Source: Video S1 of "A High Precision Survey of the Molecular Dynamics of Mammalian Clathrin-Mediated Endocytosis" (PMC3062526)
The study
The authors use live TIRF microscopy of NIH-3T3 mouse fibroblasts to detect when single endocytic vesicles pinch off (scission), and use that moment as the time reference for measuring endocytic proteins.

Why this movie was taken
It is an example of the raw data behind the scission assay. It shows a small region at the coverslip-facing surface of one living cell co-expressing clathrin light chain-mCherry (Clc) and transferrin receptor tagged with pH-sensitive phluorin (TfR-phl). The bath alternated between pH 7.4 and pH 5.5, with an image every 2 s. Left panel: Clc-mCherry, marking clathrin-coated structures. Right panel (TfR5): TfR-phl at pH 5.5 only, when receptor exposed at the surface is quenched and receptor sealed off from the bath stays fluorescent. Contrast is inverted: darker means more fluorescence. Images at one pH are 4 s apart; the movie's own frame interval is not stated, and no clock or scale bar is visible. The analysis treats one camera pixel as about 0.1 µm; whether the movie was rescaled is not stated.

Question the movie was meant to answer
Where and when do vesicles pinch off relative to clathrin-coated structures, and how do those structures behave around that time?

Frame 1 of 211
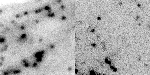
Clathrin-mediated endocytosis is running at the adherent membrane of this fibroblast. Clathrin and its adaptors gather transferrin receptors into coated patches, the membrane bends into a pit, and, as known from other work, dynamin helps sever the neck before the vesicle uncoats. Alternating the bath pH asks whether receptor is still connected to the outside: acid quenches TfR-phl at the surface and in open pits, while receptor in a sealed, near-neutral compartment stays fluorescent. A new TfR5 spot appearing at a clathrin structure would therefore mark scission, to within the 4 s between acid images.

At this moment the membrane holds clathrin structures of very unequal content, from faint puncta, possibly young or dim coats, to large clusters that are probably several neighbouring pits or extended plaques. A row of them follows the cell margin. Sealed receptor is much sparser. Several bright TfR5 spots have no clathrin at the matching position, so they are probably carriers that have already uncoated, or endosomes. Others, including those along the lower edge and a faint one beside an isolated clathrin spot, lie on or near coats. A single image cannot tell which of these just pinched off, because older internal receptor also resists the acid.

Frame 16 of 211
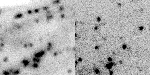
Several coats now appear to be releasing vesicles, and the order of events fits scission. A bright coat at the cell margin and another deeper in the cell each gained a new TfR5 spot while clathrin was present. Both coats then faded, and the new TfR5 spot also disappeared or shrank. Receptor was probably sealed off as the neck broke, after which the coat disassembled. The vesicle then probably moved out of the thin TIRF layer or began to acidify. A faint coat near the lower cluster completed most of this course: it gathered clathrin, then dimmed as TfR5 appeared at its position.

The large cluster behaves differently. Sealed receptor appeared and vanished at its upper end, yet most clathrin stayed, so vesicles probably bud from part of a plaque or from neighbouring pits. Just beyond that end, a separate coat has a fresh TfR5 spot and retains some clathrin.

Several TfR5 spots without clathrin persisted, favouring endosomes over fresh vesicles.

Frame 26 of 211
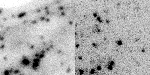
Scission now spreads through much of the margin row, and the coats have two fates. The two compact, bright coats in its middle gained TfR5 one after the other, the one nearer the elongated coat first, and each lost nearly all its clathrin within about two images. A third, farther along, dimmed more gradually after its TfR5 spot. This fits pinching off followed by rapid uncoating, probably by auxilin and Hsc70 as known from other work [PMC4436892]. Neighbouring timing alone does not show that one event triggers the next.

Other sites survive release. The elongated margin coat gained TfR5, lost it, and has it again while clathrin remains. In a pair of coats farther along the margin, both flashed TfR5; one kept most of its clathrin, while the other lost about half and rebuilt it within a few images. These probably release vesicles from part of a larger lattice, or are several unresolved pits.

Deeper in the cell, a faint isolated coat gained TfR5 and then faded; a bright TfR5 spot now lies just beside it, possibly the departing vesicle. A small coat beyond the large cluster did the same within two images. Fresh puncta behind the margin show that coat assembly continues.

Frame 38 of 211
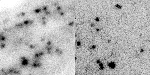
Isolated coats and a large cluster are both releasing receptor, but on different schedules. The isolated coat above the large cluster gives the clearest sequence: TfR5 appeared abruptly at its position while it was clathrin-rich, the coat held for about three images, clathrin then collapsed between one image and the next, and TfR5 vanished two images later. Uncoating here lagged sealing by roughly 12 s if images are 4 s apart. Faint clathrin soon returned there, suggesting renewed assembly at or near the site. The lower coat of the far marginal pair also gained TfR5 and lost about half its clathrin by the third image. Its TfR5 spot next appeared slightly deeper in the cell, possibly as the vesicle moved off.

My last note called the elongated margin coat a surviving site, but it has now broken down to weak puncta after its TfR5 signal. The elongated part of the large cluster lost much of its clathrin, while the large TfR5 spot already at its lower end stayed, probably several vesicles or a fused endosome. Its round neighbour kept most of its clathrin. New marginal and deeper coats have meanwhile strengthened, so loading continues.

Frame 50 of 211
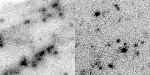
Scission has moved to other coats, and even faint ones complete it. The bright margin coat gained TfR5 while still full of clathrin, held that clathrin for two images, then lost about half of it abruptly; the sealed receptor stayed bright for about five images, so it briefly outlasted the uncoating. The small coat at the outer margin and a faint one just above the upper end of the large cluster also gained TfR5 and then lost clathrin, but sealed receptor remained there, so vesicles probably linger near the membrane after uncoating. A clathrin-free TfR5 spot near the small coat vanished as that coat lit up, so movement contributes uncertainty.

Other margin coats showed brief TfR5 but kept some clathrin, perhaps through partial release or renewed assembly. The bright coat lower along the margin faded within one image without a matching TfR5 spot, so it may have aborted or its scission was missed.

The large cluster's elongated part has rebuilt into a nearly continuous chain. A bright TfR5 spot has just appeared at its upper end, whose clathrin has yet to fall.

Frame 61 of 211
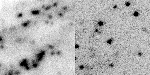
Margin coats are at three stages of the same cycle. Near the margin's far end, one coat gained TfR5 while rich in clathrin, then its clathrin stretched and weakened as the sealed receptor lingered nearby. The coat just deeper gained TfR5 later and has begun to dim. A third, which had been strengthening, has only now gained a strong TfR5 spot and still holds its clathrin, as expected if scission precedes uncoating. Two outer coats assembled from barely detectable signal and still lack TfR5, so they have probably not pinched off.

Two other coats disappeared without a clear TfR5 spot, so they may have aborted, released little labelled receptor, or escaped detection.

At the large cluster's upper end, clathrin thinned after the TfR5 burst noted earlier, supporting scission there. It then partly rebuilt and broke into weaker puncta, while the round neighbour enlarged. A bright TfR5 spot beside faint deep puncta could be scission or an arriving endosome.

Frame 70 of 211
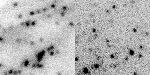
Scission now reaches one of the outer coats that lacked sealed receptor. It gained TfR5 while clathrin-rich, then both signals collapsed within a few images, supporting the idea that it had not yet pinched off. The brighter one gained TfR5 near its inner edge and shrank to a smaller focus, while a neighbouring coat lost about half its clathrin after its own TfR5 spot. The third coat of my last note also uncoated promptly, but two clathrin foci have since strengthened there. One of them carried TfR5 for a single early image, possibly the departing vesicle, and neither carries it now, suggesting renewed assembly.

The large cluster is thinning in parts. Its round neighbour shrank to a compact focus after TfR5 appeared at its edge, and sealed receptor remains beside it; a new TfR5 spot has also settled on the elongated part, which keeps its clathrin. Just beyond the upper end, one of two adjacent coats gained strong TfR5, then lost its clathrin while the vesicle probably lingered. Its neighbour stayed coated.

The bright deep TfR5 spot dimmed rapidly while faint clathrin persisted, leaving scission or endosome movement possible. New coats have appeared at the margin.

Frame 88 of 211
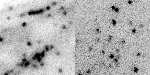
Assembly and scission run side by side. The clearest release comes from the inner of the two adjacent coats just behind the marginal row: it gained strong TfR5 while clathrin-rich, stayed fully coated for about three images, then lost half its clathrin over the next two as the sealed receptor shifted deeper and disappeared. Uncoating again follows scission with a short lag. The coat at the large cluster's upper end uncoated faster, within two images of gaining TfR5, and a marginal coat toward the row's far end also released. The neighbour that had stayed coated beyond the cluster weakened, and TfR5 then appeared over clathrin regathering there. An isolated coat below the cluster has just gained TfR5 but remains coated, as expected soon after scission.

One strongly growing outer margin coat collapsed without TfR5 in any image, so it aborted, carried little labelled receptor, or its vesicle left within the 4 s gap. A deep coat with sealed receptor moving beside it took on TfR5 directly, lost clathrin from the next image, and then rebuilt, so scission there is likely, though movement of the neighbouring spot could mimic it.

The large cluster has spread into a longer chain and its round neighbour has broadened. Sealed receptor sat on its core almost throughout without clear loss of clathrin, as expected of an endosome or of repeated release. Marginal puncta now form a dense bar, probably many close pits or a plaque, with fresh TfR5 at one part.

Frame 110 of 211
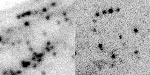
The margin row now carries four sealed-receptor spots, gathered over several releases rather than one burst. The dense bar gained TfR5 in its middle, thinned to a faint chain, then reassembled into separate coats, supporting my view that it was many close pits. Of the four spots, two are new in this image, one appeared two images earlier, and the one at the far side is receptor that has sat along its coat for about ten images and slid inward. The strongest sits where a bright coat has just lost most of its clathrin, but a clathrin-free spot that had long stayed beside that coat disappears at the same moment and may contribute. The others lie on or beside coats that remain, so uncoating there probably has yet to follow.

Small coats gave the cleanest sequences. Two at the outer edge, one beyond the large cluster and one beside its round neighbour each gained TfR5 as clathrin fell or shortly before. The isolated coat below the cluster also faded after its earlier TfR5. A coat just behind the row instead flashed TfR5 and stayed bright, suggesting partial release or an unresolved neighbour.

The large cluster first thickened; its elongated part has now fragmented with sealed receptor at its centre, while the round neighbour compacted and kept its clathrin. One deep, clathrin-free TfR5 spot persisted throughout, as expected of an endosome.

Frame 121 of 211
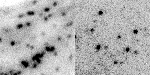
The receptor-bearing coats along the margin now part ways. The coat at the far side of that group vanished in the next image, as did most of its TfR5, and the dense bar lost its outer end after TfR5 strengthened there, leaving a compact coat farther along. Where a bright coat had just emptied, clathrin rebuilt beneath the TfR5 by the next image, stayed for about seven images and was then lost again; the receptor outlasted this second coat by two or three images before disappearing. Renewed budding from the same place, or a neighbouring pit, fits this better than a single vesicle parked on bare membrane. Two small coats behind the row also faded with brief TfR5. A brighter one there collapsed after only a faint signal, perhaps because it carried little labelled receptor.

The large cluster reversed its fragmentation: its elongated part thickened after its TfR5 dispersed, supporting repeated budding alongside assembly. Just beyond its upper end, a coat gained TfR5, then lost both signals. TfR5 has now appeared on the nearby upper-end coat, which still holds its clathrin.

Behind the margin, one coat enlarged and resolved into two without clear TfR5, and a deeper one grew steadily, also without TfR5, so both sites are probably still loading.

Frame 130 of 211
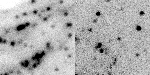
The coat at the large cluster's upper end comes apart in two releases, confirming the scission begun in my last note. The half with TfR5 lost its clathrin promptly. A TfR5 spot then appeared briefly a little deeper, possibly the departing vesicle. TfR5 next appeared on the clathrin that remained, which faded as that signal lingered and vanished. This favours neighbouring pits maturing independently, though clathrin persists just beyond. The elongated part stayed thick, with only brief TfR5 along its lower edge.

An isolated coat well behind the margin strengthened and has only now gained strong TfR5 while still clathrin-rich, so it has probably just pinched off. A marginal coat flashed TfR5 but stayed coated, while another disappeared without a match.

The two foci that I thought had resolved have rejoined into a growing, elongated coat, probably a shared lattice or crowded pits. Other coats also strengthened without TfR5 and are probably loading. A bright, clathrin-free TfR5 spot drifted slowly throughout, as expected of an endosome.

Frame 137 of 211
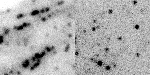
Several coats that were loading have now pinched off. The isolated coat well behind the margin completes the sequence from my last note: it stayed clathrin-rich for about three images after gaining TfR5, then uncoated abruptly while sealed receptor lingered briefly. Uncoating can therefore lag scission.

The growing elongated coat behind the margin gained a large TfR5 spot at its deeper end, then lost much of its clathrin and became a narrow chain. A short-lived TfR5 spot then appeared just deeper, perhaps a departing vesicle, and a smaller one now lies on the chain, supporting repeated release from a crowded site.

Along the margin, three coats lit up together. The largest, which had been enlarging, and an outer one retain TfR5 and clathrin; the third only flashed TfR5. Fresh receptor also sits on the large cluster's round neighbour and the tip of its lower arm, both still coated, while the upper end has rebuilt into a continuous extension.

The deep coat that had been growing lost most of its clathrin first, and TfR5 lit its remnant only an image or so later. That could be a scission whose first moments were missed, or a passing vesicle. One other coat faded with no TfR5 at all, so it may have aborted or its scission was missed.

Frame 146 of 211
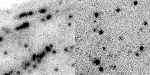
Coats along the margin are releasing receptor repeatedly from nearly the same places. The coat at one end of the main row gained TfR5 and thinned, then rebuilt within a growing chain that now carries a fresh TfR5 spot. The chain's opposite end has condensed into a compact coat with new TfR5. The isolated outer coat lit up a second time after its first TfR5 faded, and only then lost most of its clathrin. Renewed assembly or close neighbouring pits could explain such repeats.

Release reached the large cluster's round neighbour and lower arm. The arm uncoated while sealed receptor lingered briefly. The round neighbour, which earlier kept its clathrin, lost it gradually beneath persistent TfR5, probably several vesicles or an endosome.

Behind the row, the narrow chain regrew into a thick coat, with TfR5 beside it. A deep coat has gained strong TfR5 while still coated. The bright clathrin-free TfR5 spot has left its long-held position; TfR5 on a nearby small coat could be scission or part of that endosome.

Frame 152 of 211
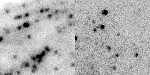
Crowded coat sites release receptor one part at a time, most clearly behind the margin. TfR5 appeared along one side of the thick coat, which lost clathrin there over the next few images. The remaining bright focus then gained its own strong TfR5 and is still coated, favouring neighbouring pits that mature separately.

The marginal chain repeats this. Its outer part thinned under existing TfR5, then its other end lit up and lost clathrin while sealed receptor brightened and lingered, possibly as more than one vesicle. The compact coat beyond dimmed promptly after its TfR5, then recovered as two foci.

The deep coat that had just gained TfR5 uncoated within two images, and its receptor vanished. The small coat with ambiguous TfR5 also dimmed alongside it, making scission more likely.

My last note suggested an endosome at the round neighbour, but that TfR5 vanished by the next image as clathrin strengthened, so departing vesicles fit too. The large cluster carries modest TfR5 without obvious loss. Deep clathrin puncta came and went without TfR5, perhaps mobile carriers.

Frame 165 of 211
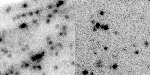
The large cluster's upper tip now shows scission clearly. Strong TfR5 appeared while the tip was clathrin-rich and grew as its coat thinned, then outlasted it, so several neighbouring vesicles may have sealed together. That receptor next lay closer to the cluster's core before vanishing, through vesicle movement or another release. Faint clathrin puncta soon appeared beyond the lost tip without TfR5, probably new assembly.

Two other coats repeat the order: a small one behind the margin gained TfR5 and faded, and the marginal chain gained TfR5 as it thinned into separate puncta. The thick coat behind the row lost and regained TfR5, reshaping each time; it is now compact with TfR5 on it, fitting successive releases. The clathrin-poor TfR5 spot persisting beside it could be a departed vesicle or endosome.

The lower-arm coat has just gained strong TfR5 and remains coated. One large margin coat only flashed TfR5 and kept growing, while two others faded without a match, so they aborted or were missed.

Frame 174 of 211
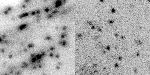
Scission continues in small coats while larger sites stay loaded. The lower-arm coat completes the sequence from my last note: it thinned slightly, then lost most of its clathrin abruptly about three images after gaining strong TfR5, yet sealed receptor lingered throughout, so its vesicle, or several, probably stayed near the membrane. A small coat behind the marginal chain gained TfR5 and then faded. Another deeper coat, and the chain's inner end, gained TfR5 late and remain coated, so uncoating probably has yet to follow.

The compact coat behind the row kept strong TfR5, which shifted, then dropped sharply while clathrin remained, fitting release from part of a crowded site or rapid rebuilding. The bright clathrin-poor spot beside it vanished abruptly, through vesicle or endosome departure.

Farther back, a coat grew beside TfR5 that had been there before it, so that receptor cannot report this coat's scission. The chain and several deep coats strengthened, mostly without TfR5. An outer margin coat faded without a match.

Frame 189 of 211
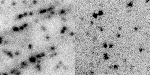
Scission and rebuilding now overlap along the margin. Three parts of the marginal chain gained TfR5 together; its outer end stayed coated for two images and thinned as its TfR5 vanished, then reassembled and now carries two strong TfR5 spots while still coated. The bright coat at the chain's other end gained TfR5 late and lost most of its clathrin, leaving sealed receptor behind. An outer coat also faded as TfR5 appeared.

Deep behind the margin, a growing coat gained strong TfR5 and lost most of its clathrin over the next three or four images, with the receptor outlasting it briefly. Near the large cluster, two small coats gave clean sequences, each gaining strong TfR5 and weakening promptly. The lower arm brightened in TfR5, lost clathrin, then partly recovered with receptor still present, suggesting overlapping releases. The cluster's core kept its clathrin through changing TfR5.

The coat growing beside older TfR5 briefly gained a nearer spot and shrank; it now has a distinct spot directly on it, better evidence of scission. Behind the row, the compact coat shrank with modest TfR5 and regrew as a chain, while an elongated deep coat formed without TfR5, probably still loading.

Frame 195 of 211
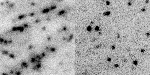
Paired scissions give the clearest sequence now. Beside the large cluster, two faint neighbouring coats gained strong TfR5 together, and their clathrin disappeared over the next two or three images. Sealed receptor outlasted both coats, so the vesicles probably lingered near the membrane. The thickened coat behind the marginal row gained TfR5 at one end and then, by the next image, at the other. It remains clathrin-rich, so uncoating has yet to follow.

In the marginal chain, clathrin thinned beneath the two TfR5 spots but persisted or rebuilt at the outer end. TfR5 then appeared on the next coat inward, through another scission or vesicle movement, and that coat is now weakening.

The coat that had a distinct TfR5 spot held its clathrin for one more image, then lost much of it in the same image as its receptor, which supports scission with the vesicle leaving quickly. The clathrin-poor spot beside it persisted and drifted, as expected of an endosome.

The large cluster's core, which my last note said kept its clathrin, has now shrunk with TfR5 on it. Its lower arm regrew, and the coat beyond its upper end strengthened without TfR5, probably loading.

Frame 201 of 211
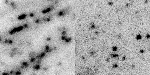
The coat behind the marginal row completes the paired scission from my last note, but stays in use. Its two TfR5 spots converged into one as clathrin thinned beneath them. That signal briefly extended a thin tail, then collapsed while clathrin rebuilt into a thick strip. The vesicles possibly clustered or fused, but ordinary movement fits too.

An outermost coat gave a cleaner course: it gained TfR5, stayed coated for about three images while both signals shifted together, then lost both. In the marginal chain, sealed receptor drifted stepwise from a small coat toward its larger neighbour, so the spot I could not explain earlier was probably a moving vesicle. The larger coat gained its own TfR5, thinned and recovered.

The coat beyond the large cluster, which I thought was loading, vanished within one image without matching TfR5, so it aborted or its scission was missed; new clathrin then gathered at the nearby tip. The lower arm thinned and recondensed beside persistent TfR5. A deep coat grew and has only now gained strong TfR5, with uncoating yet to come.

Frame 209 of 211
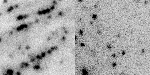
The deep coat completes the order begun in my last note: its clathrin fell within two or three images while TfR5 remained, then that signal vanished too. TfR5 briefly marked a faint punctum beside it, from another scission or a moving vesicle.

Behind the marginal row, two small coats were lost after TfR5 appeared on one and then the other. Sealed receptor outlasted both, through successive scissions or one vesicle drifting. The thick strip gained strong TfR5, lost its outer clathrin and condensed, consistent with renewed partial release. A neighbouring marginal coat has only now gained TfR5 and remains coated.

The large cluster's upper end thinned, then rebuilt as a beaded extension carrying TfR5. In line with its far end, a large coat gained clathrin beneath persistent TfR5, probably from crowded pits releasing and assembling together, or an endosome alongside. The largest marginal coat lengthened without clear TfR5, so loading continues, while smaller coats faded without a match.

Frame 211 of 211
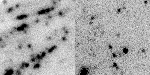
The movie ends with two large sites probably releasing vesicles and no uncoating yet. At the upper end of the large cluster, the TfR5 on the beaded extension was gone in the next image while clathrin gathered toward its tip. The last image shows a much stronger TfR5 spot there, over a coat now condensed into a compact rod. The abrupt return suggests a new scission, or several together, though a vesicle coming back into the TIRF layer is possible. The largest marginal coat, which my last note described as loading, has also gained TfR5 as its narrow end thinned.

The marginal coat that had just acquired TfR5 dimmed steadily in that signal, keeping over half of its peak and nearly all of its clathrin, so its sealed vesicle is probably leaving or acidifying while the larger lattice stays. Several TfR5 spots with little clathrin behind the row vanished within one image, probably through vesicle departure or acidification. Beside the cluster, receptor persists over coated sites. Here, compact coats mostly uncoat after sealing receptor, while extended ones repeatedly seal and rebuild.

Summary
Clathrin-mediated endocytosis runs continuously at this fibroblast's adherent membrane. Coats gather transferrin receptor, membrane necks are severed, and coats disassemble. TfR-phl that stays bright in acid reports receptor sealed from the bath. If each frame is one acid image, the movie lasts about 14 minutes.

At frame 1, coats range from faint puncta to a large cluster, and some sealed receptor lies away from clathrin, probably in endosomes or uncoated vesicles. By frame 26, compact margin coats gain TfR5 and lose clathrin within about two frames. Release continues throughout; near frame 110 four receptor spots line the margin row, but they accumulated over several images rather than in one burst. Small coats mostly vanish afterwards. Larger sites, such as the cluster and the coat behind the margin, thin and rebuild through frames 121–211, probably as crowded pits or lattices. New coats assemble meanwhile. At frame 211, fresh TfR5 marks the cluster's condensed upper extension, whose coat remains.

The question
The movie answers this partly. About two-thirds of new TfR5 spots appear on clathrin, against about a quarter expected at random places and two-fifths at the same places at random times, so vesicles pinch off preferentially at coats and when those coats are present. Averaged over 110 such events, clathrin rises over the preceding 40 s, is highest around the image in which TfR5 appears, and then falls by about a third within three images. Isolated coats show the order best: frames 31–36, 130–137, 146–152 and 201–209. Clathrin fell below half within one to three frames (about 4–12 s if frames are 4 s apart) in 48 of the 110; in 34 it took longer, and in 28 it did not do so within 12 frames. Clear examples stayed fully coated for two or three images after sealing (frames 39–41, 71–75 and 130–134). Compact coats usually disappear, whereas larger sites often survive and release again (frames 137–165 and 189–211).

Timing is no finer than the 4 s between acid images. Crowded pits, moving endosomes and vesicles leaving the TIRF layer make some assignments uncertain, and the pooled counts include crowded sites. One region of one cell cannot establish general timing or the frequency of each outcome.

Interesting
1. Some sites persist. A coat behind the margin occupies nearly the same place at frames 61, 130, 174 and 211, despite intervening losses, and one margin site rebuilt clathrin beneath sealed receptor within an image (frames 110–119). In Swiss 3T3 cells, pits can form consecutively at one hot spot, and long-lived plaques also fluctuate [PMC2731173]. Local adhesion, actin or lipids might favour assembly there. I am confident that coats recur, but not of the cause. Super-resolution or correlative electron microscopy could separate plaques from neighbouring pits; imaging adhesion and actin markers, then perturbing them, could test the cause.

2. Sealed receptor sometimes outlasts its coat, as at frames 174 and 195, and sometimes vanishes with or before it. Vesicles may be tethered, or may differ in acidification. The variation is fairly clear, its cause is not. Adding a pH-insensitive receptor tag and imaging auxilin and Rab5 would separate departure, acidification and endosome fusion.

3. Some coats fade without TfR5 in any image, as around frames 58, 81 and 196. They may abort, carry little labelled receptor, or release and leave within the gap between images. My confidence in abortion is low, and other work finds abortive coats hard to tell from productive pits [PMC7192580]. Faster imaging with dynamin and a second cargo could distinguish these outcomes.

